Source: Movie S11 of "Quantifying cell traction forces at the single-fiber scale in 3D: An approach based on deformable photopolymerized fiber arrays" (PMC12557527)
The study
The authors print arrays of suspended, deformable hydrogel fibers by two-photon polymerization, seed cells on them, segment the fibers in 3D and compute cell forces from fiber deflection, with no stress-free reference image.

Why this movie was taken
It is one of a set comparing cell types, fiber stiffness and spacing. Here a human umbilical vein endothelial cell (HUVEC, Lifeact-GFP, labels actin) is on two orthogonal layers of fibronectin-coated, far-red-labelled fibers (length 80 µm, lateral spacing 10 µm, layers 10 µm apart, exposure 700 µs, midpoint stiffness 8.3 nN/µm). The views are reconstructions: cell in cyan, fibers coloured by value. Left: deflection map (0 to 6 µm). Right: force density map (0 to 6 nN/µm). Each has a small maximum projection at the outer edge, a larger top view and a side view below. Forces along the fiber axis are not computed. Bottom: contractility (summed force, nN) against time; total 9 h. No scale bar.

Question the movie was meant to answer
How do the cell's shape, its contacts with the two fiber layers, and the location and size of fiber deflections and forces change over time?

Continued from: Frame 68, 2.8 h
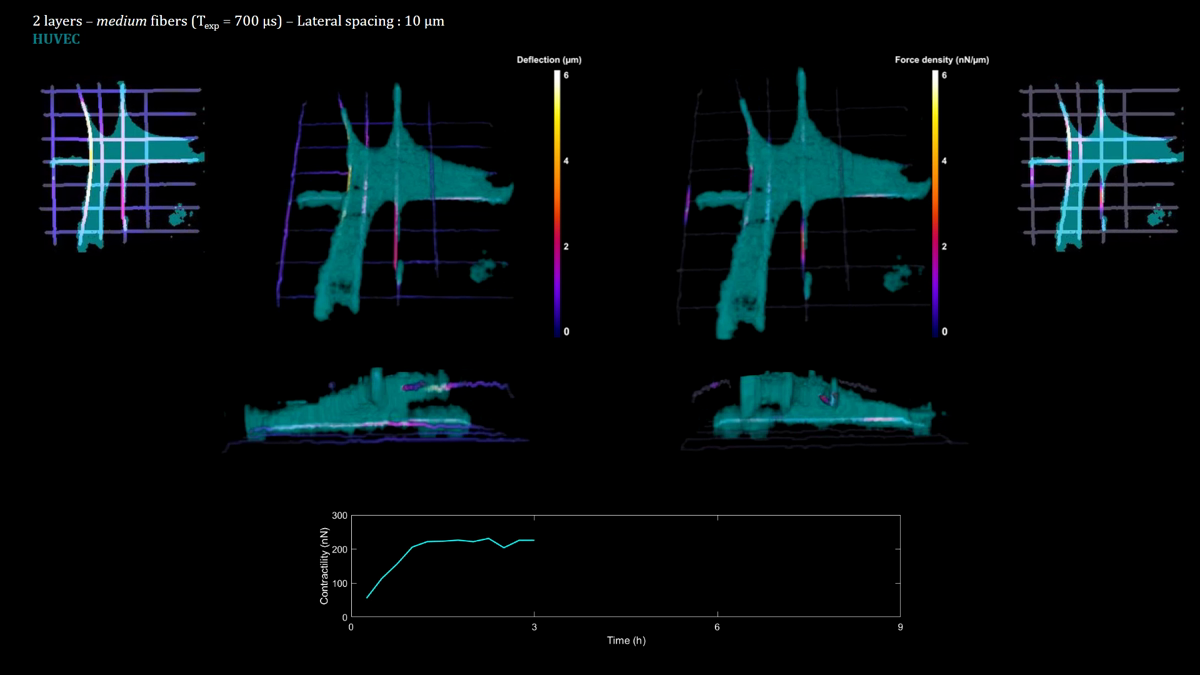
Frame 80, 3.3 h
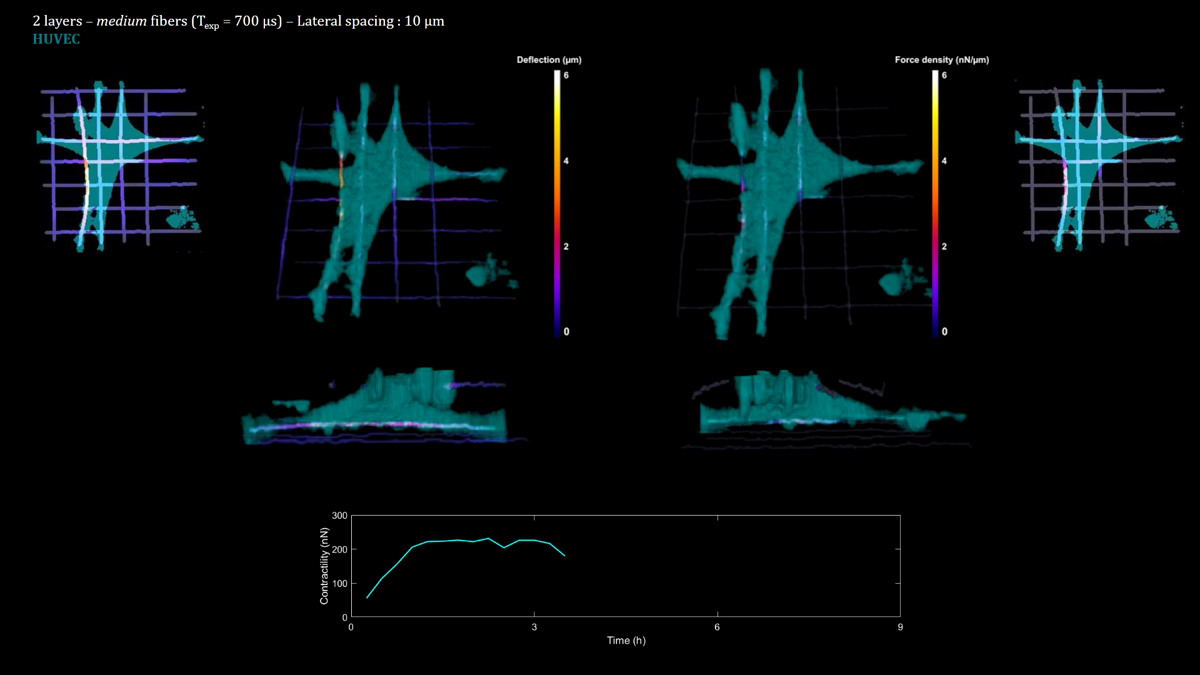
The endothelial cell exchanges its lower-layer grip between neighbouring fibers and loses pull while doing so. Its broad arm across two lower fibers first forks, then collapses within one step to a thin arm on one fiber, leaving a short stub on the other. On the opposite side, a stub on that same retained fiber grows out past the outermost upper fiber as the older arm withdraws. The outermost fiber loses its local force, so the 2.8 h anchor was short-lived.

On the upper layer, the third fiber relaxes as its stub retracts and the isolated piece disappears. Arms on the first fiber shorten and regrow, and the second gains a new arm opposite its persistent one. The first fiber stays strongly bowed.

Contractility slips from about 227 to 217, then 180 nN, a deeper drop than at 2.3 h despite the new arms. Probably the new adhesions are not yet fully loaded, though thin arms pulling along their fibers would also hide force.

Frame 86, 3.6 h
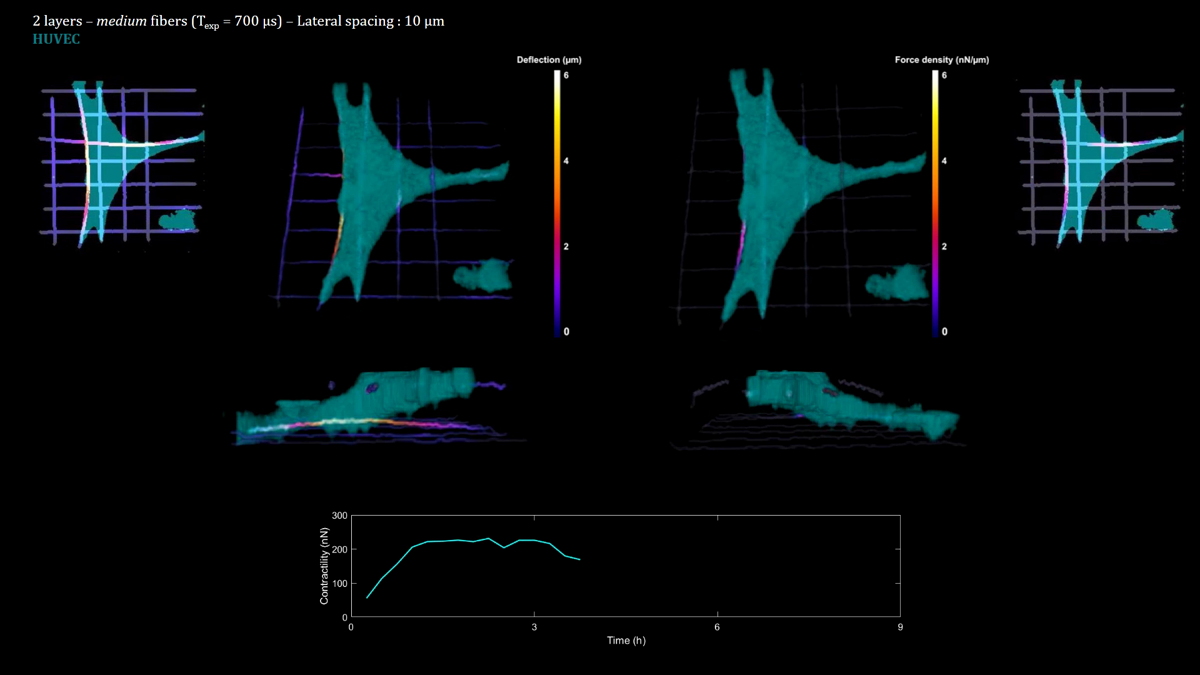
The endothelial cell simplifies from a many-armed cross to three corners, consolidating its grip while total pull keeps slipping. Within one step it withdraws the lower-layer arm on one side and the upper arm on the third gripped fiber. That fiber is left with only faint force at the edge of the sheet.

The cell now spans the strongly bowed upper fiber and its neighbour as a nearly continuous sheet, forking at both ends, and the gaps along the bowed fiber have filled. Its remaining lower arm is thicker, joined to the upper grip by long concave edges, as expected of a tensed cortex. Force density is now highest on the lower fiber at this arm's base, where the concave edges converge, and that fiber bows sideways again by about 3 µm. Its vacated half stays arched, with deflection fading outward and little force density, so it bends passively.

Contractility eases from about 180 to 168 nN, a slower loss than before. Fewer sideways anchors probably explain it, though the lower arm's pull along its own fiber goes uncounted, so true tension may have fallen less.

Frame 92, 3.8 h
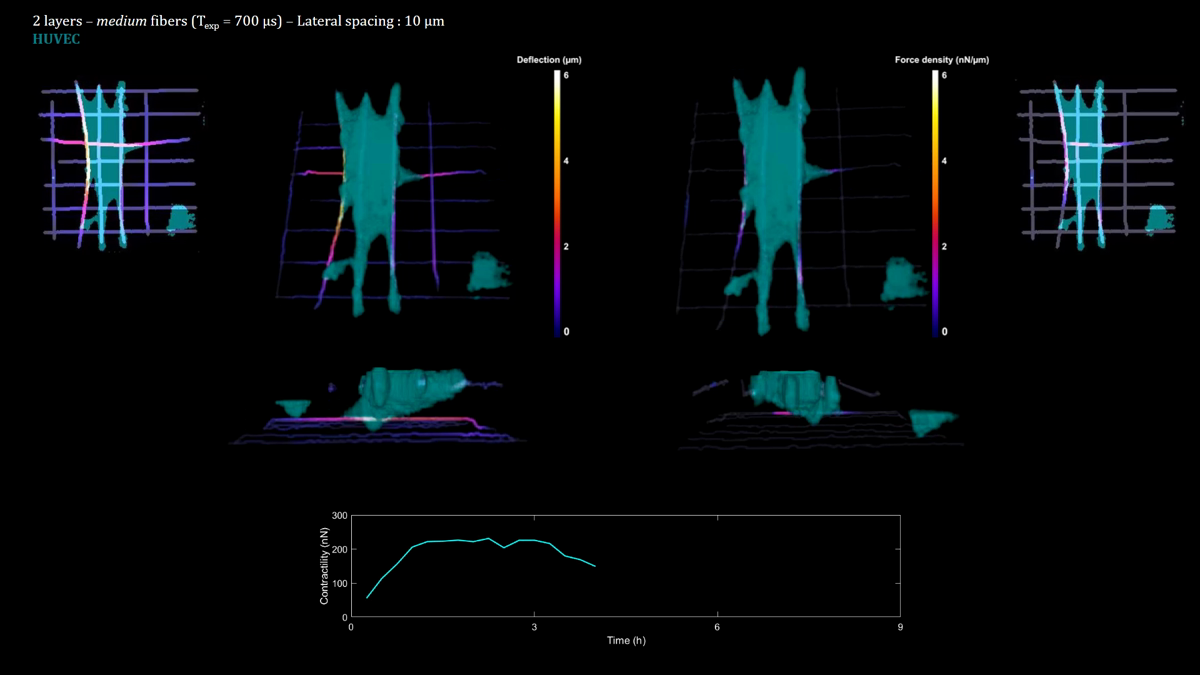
The endothelial cell gives up its long lower-layer arm and realigns along the upper layer, while its measured pull keeps falling. Within one step the arm shrinks to a short spike on the same lower fiber, and the three-cornered body becomes an elongated sheet across three upper fibers. It covers the third, previously barely loaded fiber end to end, and arms with concave edges between them extend at both ends. Part of the first fiber is bared, apart from a side branch reaching back to it near one end.

The third fiber now carries local force beside an arm, while the first stays bowed with weaker force along its bared stretch. The lower fiber remains raised, with force concentrated beneath and beside the body, so the remaining foot still links the layers.

Contractility falls from about 168 to 150 nN despite the added sideways grip, which weakens the 3.6 h explanation of too few anchors. Probably the new adhesions are not fully loaded or myosin tension has eased; pull along the upper fibers remains uncounted.

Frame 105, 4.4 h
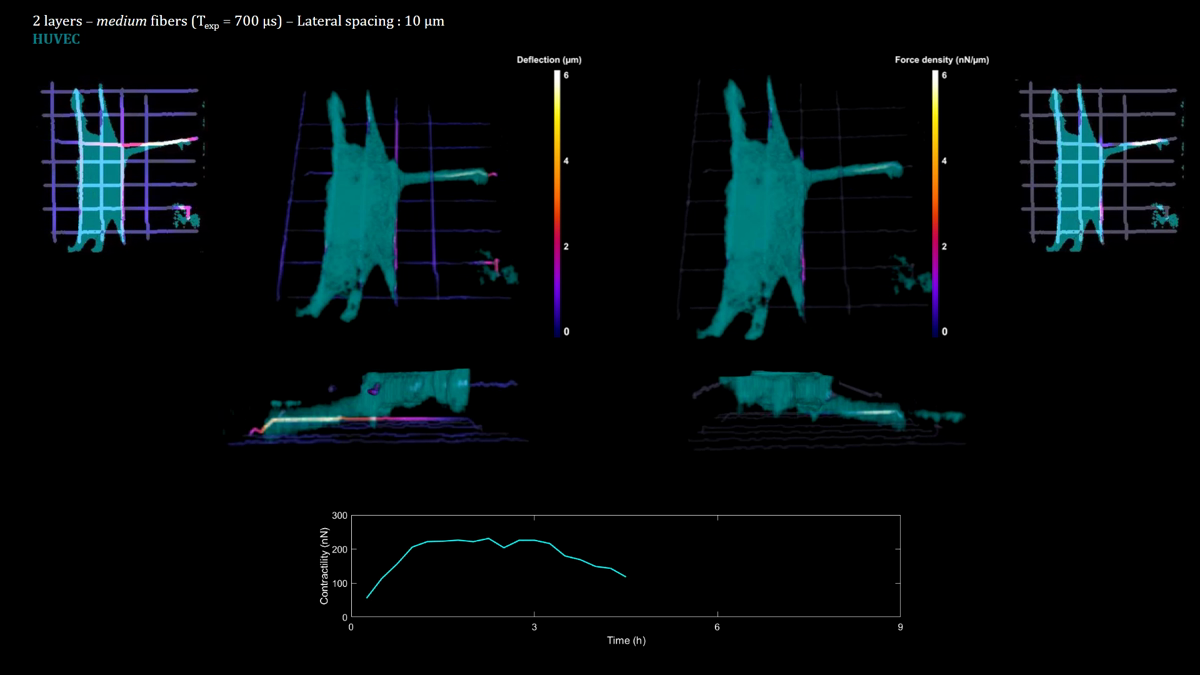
The endothelial cell first concentrates on the upper layer, then relaunches its lower arm, while its measured pull keeps falling. The lower spike withdraws and its bared fiber largely relaxes, leaving loading mainly beneath a small foot. Within the next step of about 15 min, an arm runs nearly to that fiber's far end, again suggesting that a retained foot can restart rapid, probably Rac-driven extension.

The arm's outer half now lifts the fiber and carries some of the strongest force density, unlike the weakly pulling outer sheet at 1.6 h. Its tip region is therefore probably a loaded anchor, although the fiber's trace rises and drops in abrupt steps there, so the peak value may be overstated.

Meanwhile, the sheet covers the first upper fiber, whose strong bow nearly straightens, while the third is partly bared and keeps modest local force.

Contractility falls from about 150 to 145, then 118 nN, so the new anchor does not offset the upper layer's loss. Reduced myosin tension, or pull redirected along the fibers, could explain this. The upper arms also end in feet that seem to reach past the fiber ends, possibly onto supports where force goes uncounted.

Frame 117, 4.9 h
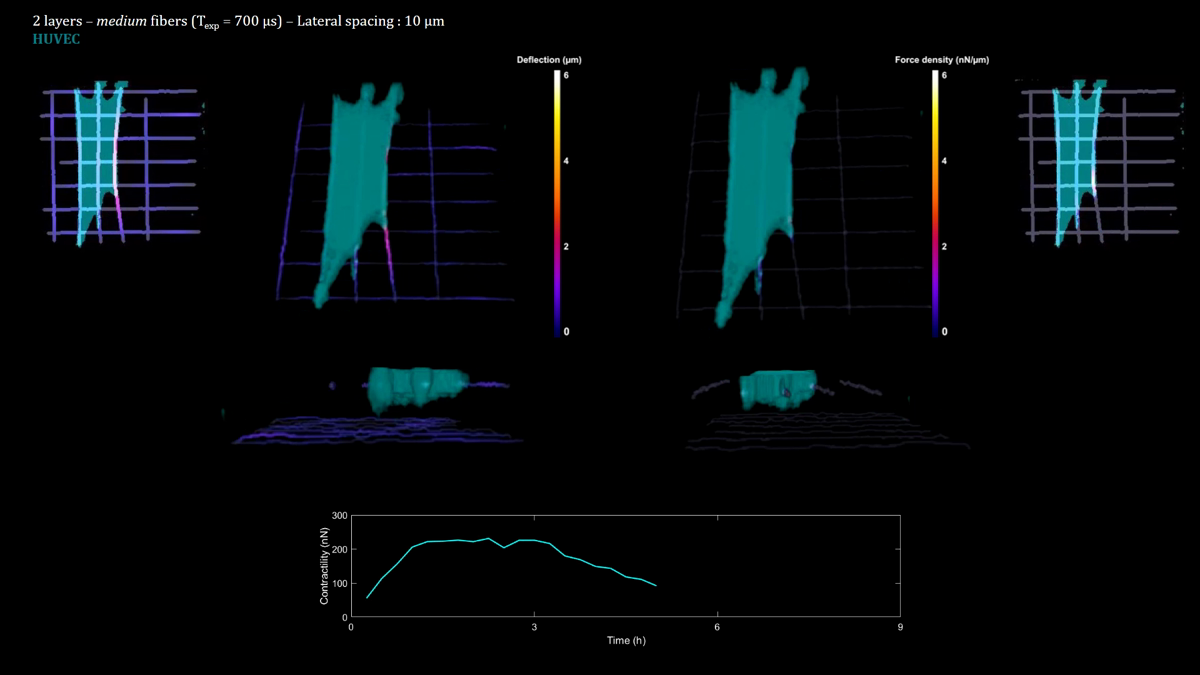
The endothelial cell peels off the lower layer and becomes a compact sheet carried by three upper fibers. Its lower arm first detaches along its length, thinning into a straight oblique strand held only at the far tip, while the lower fiber springs back flat. The strand then disappears and the side view shows a clear gap beneath the cell. The anchor loaded at 4.4 h was therefore short-lived; cortical tension probably peeled its adhesions progressively, with the tip failing last.

On the third upper fiber, the cell regains grip through a short side arm, then fills the concave gap. That fiber now bows strongly inward, with force density highest beside the concave edge where coverage ends, and the bared stretch beyond bends passively.

Contractility eases from about 118 to 111, then 93 nN, as expected after losing a whole layer. The cell's long axis now follows the fibers, so uncounted axial pull may exaggerate the loss. The separate body also disappears from view.

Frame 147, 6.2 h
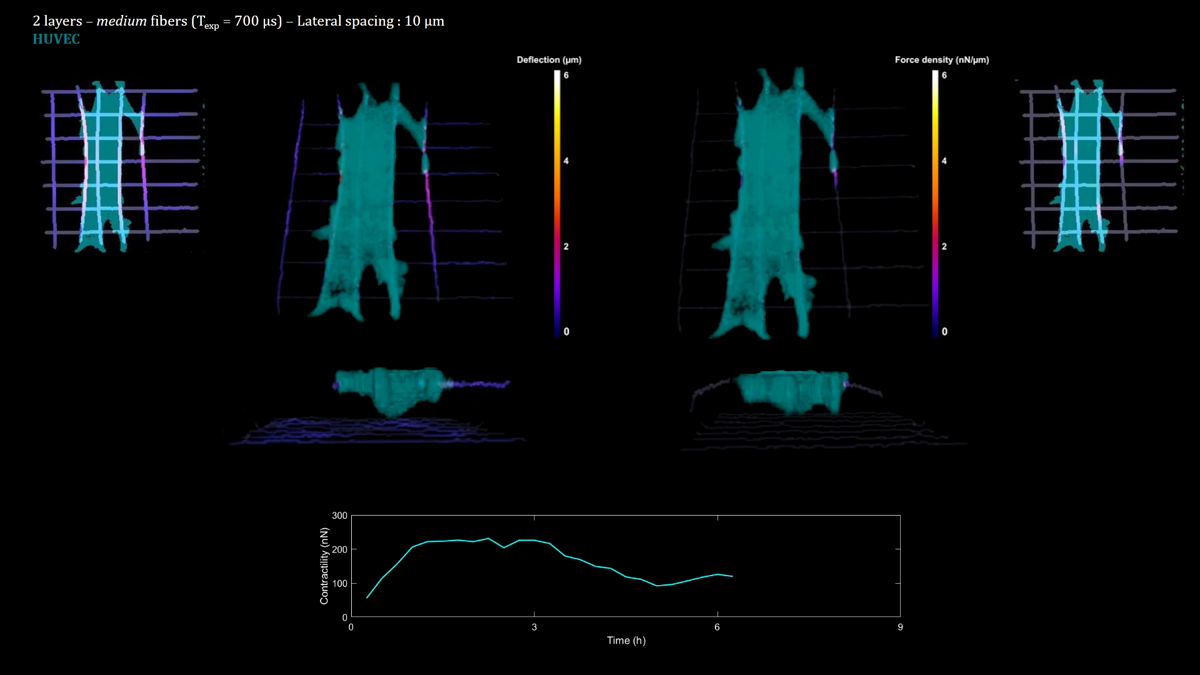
The endothelial cell reverses its long decline in measured pull by regripping the upper layer and then capturing a fourth fiber, so the low at 4.9 h was not a permanent loss of contractile capacity. It first forks into arms along its two outer fibers. It then bares half of one and regrows a lacy arm there as the opposite arm shortens, and finally both arms are present again.

Near the other end, a new side arm reaches across the gap and hooks the fourth fiber, then lengthens along it. That fiber bows toward the cell, with force density raised at the grip's edges and passive bending beyond, so the new anchor is loaded within about 15 min.

Contractility rises from about 93 to 118 nN before this capture, peaks near 127 with it, then eases to 120. Rebalanced adhesions or renewed myosin tension therefore probably began the recovery. The underside bulges toward the lower layer again, but those fibers show no clear load.

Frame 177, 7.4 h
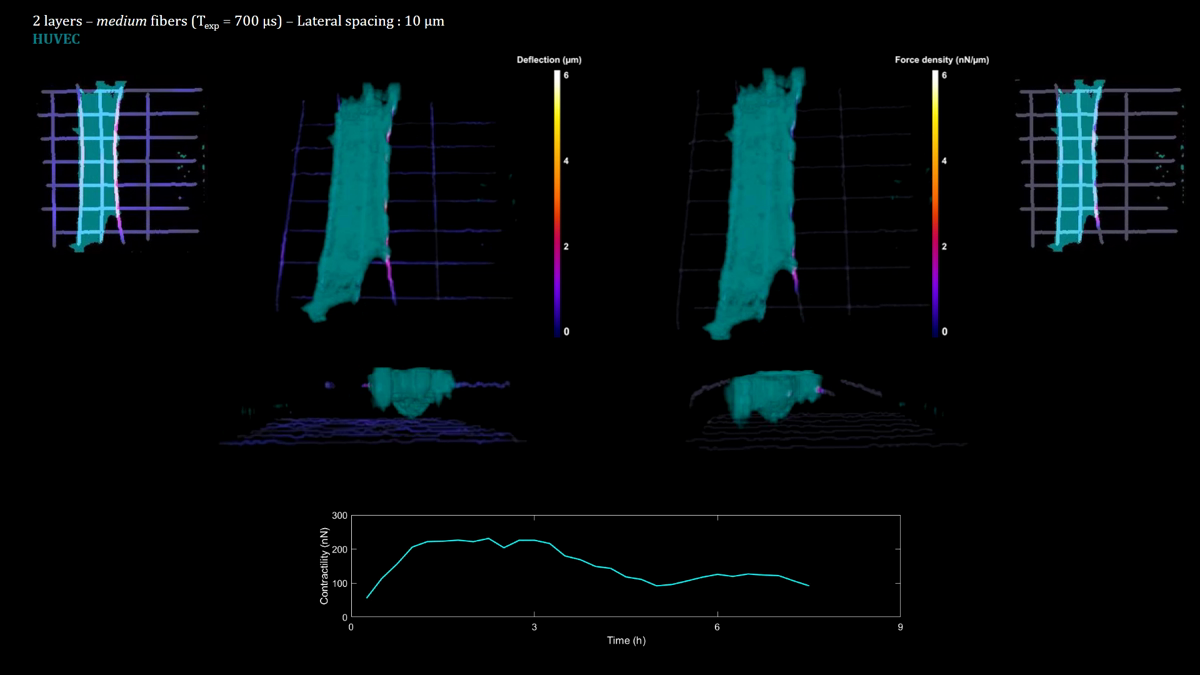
The endothelial cell drops its newest anchor and settles into a compact sheet on three upper fibers, where its measured pull holds and then fades. Within one step it withdraws the side arm from the fourth fiber, which springs back almost straight, and fills the gap between its arms at the opposite end. Contractility nonetheless edges up from about 120 to 127 nN, so the remaining anchors took over the load, and the 6.2 h capture was short-lived.

The cell then trims and regains its grip at the ends of its outer fibers, first on one side, then the other. Force density appears at each newly exposed edge.

Contractility slips only to about 123 nN, then drops to 108 while the sheet covers all three fibers nearly end to end. Lost coverage therefore cannot explain the start of this decline; lower myosin tension or pull turned along the fibers is more likely. It reaches about 93 nN as one outer fiber is partly bared behind a concave, still loaded edge. The underside bulge still loads no lower fiber clearly.

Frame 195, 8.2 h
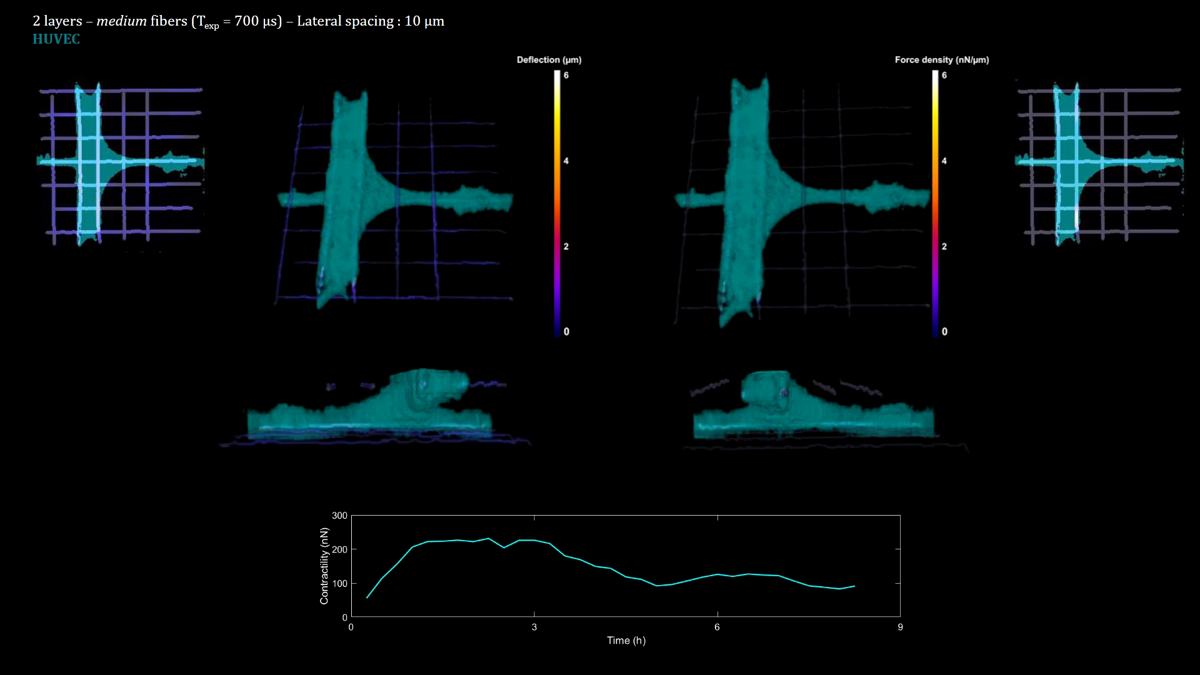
The endothelial cell re-enters the lower layer and trades a third upper fiber for it, becoming a cross. It first bares more of its outer upper fiber as its underside pushes a finger downward. By 7.9 h it has caught a lower fiber and spread along it both ways, and by 8.2 h the arms cover it almost end to end. The persistent underside bulge probably served as a probe until integrins caught fibronectin and Rac-driven actin growth followed.

On the upper fiber, the shrinking grip carries rising force density at its edge, then lets go, and the fiber springs back straight. Broad concave edges now link the layers, as expected of a tensed cortex.

The new lower fiber stays nearly flat, unlike the earlier arched ones, so its grip is probably immature or balanced, or pulls mainly along the fiber. Contractility dips from about 93 to 84 nN, then returns to 92. Another lower fiber's brief deflection carries no force density, so it is probably a tracking error.

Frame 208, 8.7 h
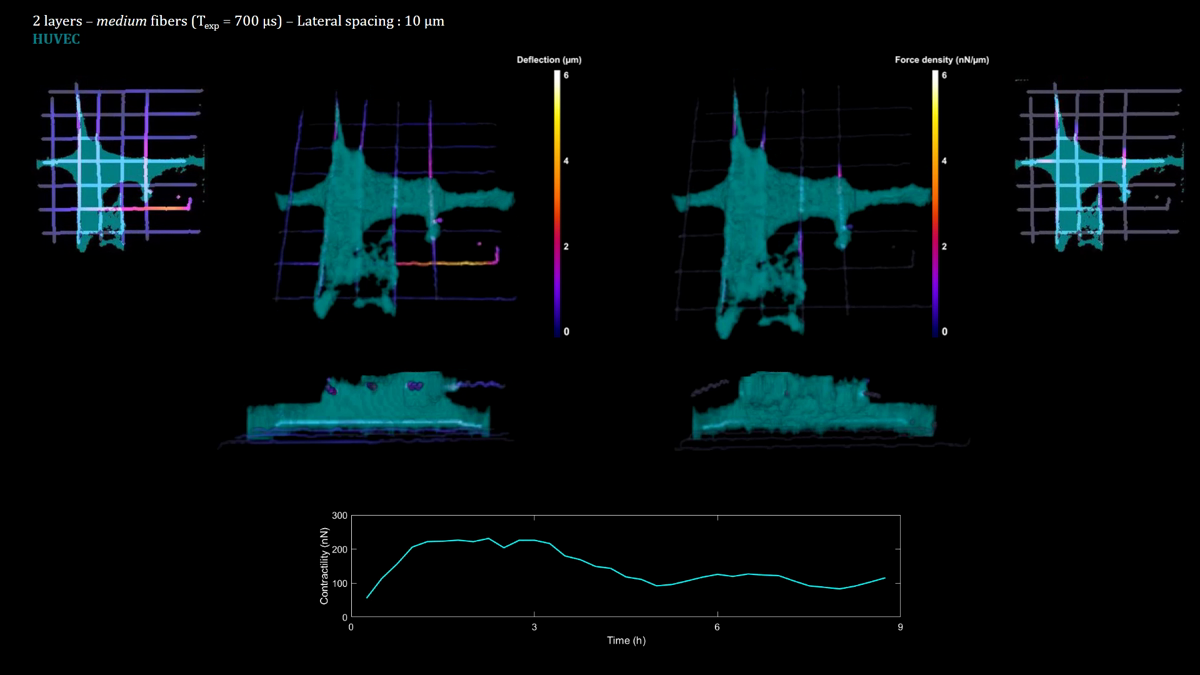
The endothelial cell uses its lower-layer arm as a base for climbing back to the upper layer, and its measured pull rises as it does so. By 8.5 h the arm has reached up to the farther of two unoccupied upper fibers and sent a short branch along it, while a lacy extension from the main upper sheet reaches the nearer one. By 8.7 h the arm has thickened and grips both, and the lace has filled in further, leaving a concave gap. Force density at the grip edges shows that these new anchors are loaded.

On the opposite side, the upper sheet withdraws to a thin spike, with force at its newly bared edges. The occupied lower fiber now arches slightly, so the nearly unloaded grip at 8.2 h is probably maturing.

Contractility climbs from about 92 to 103, then 116 nN, probably because new integrin anchors give myosin more sideways resistance. Another lower fiber's large deflection has a hooked end and almost no force density, so it is probably a tracing error.

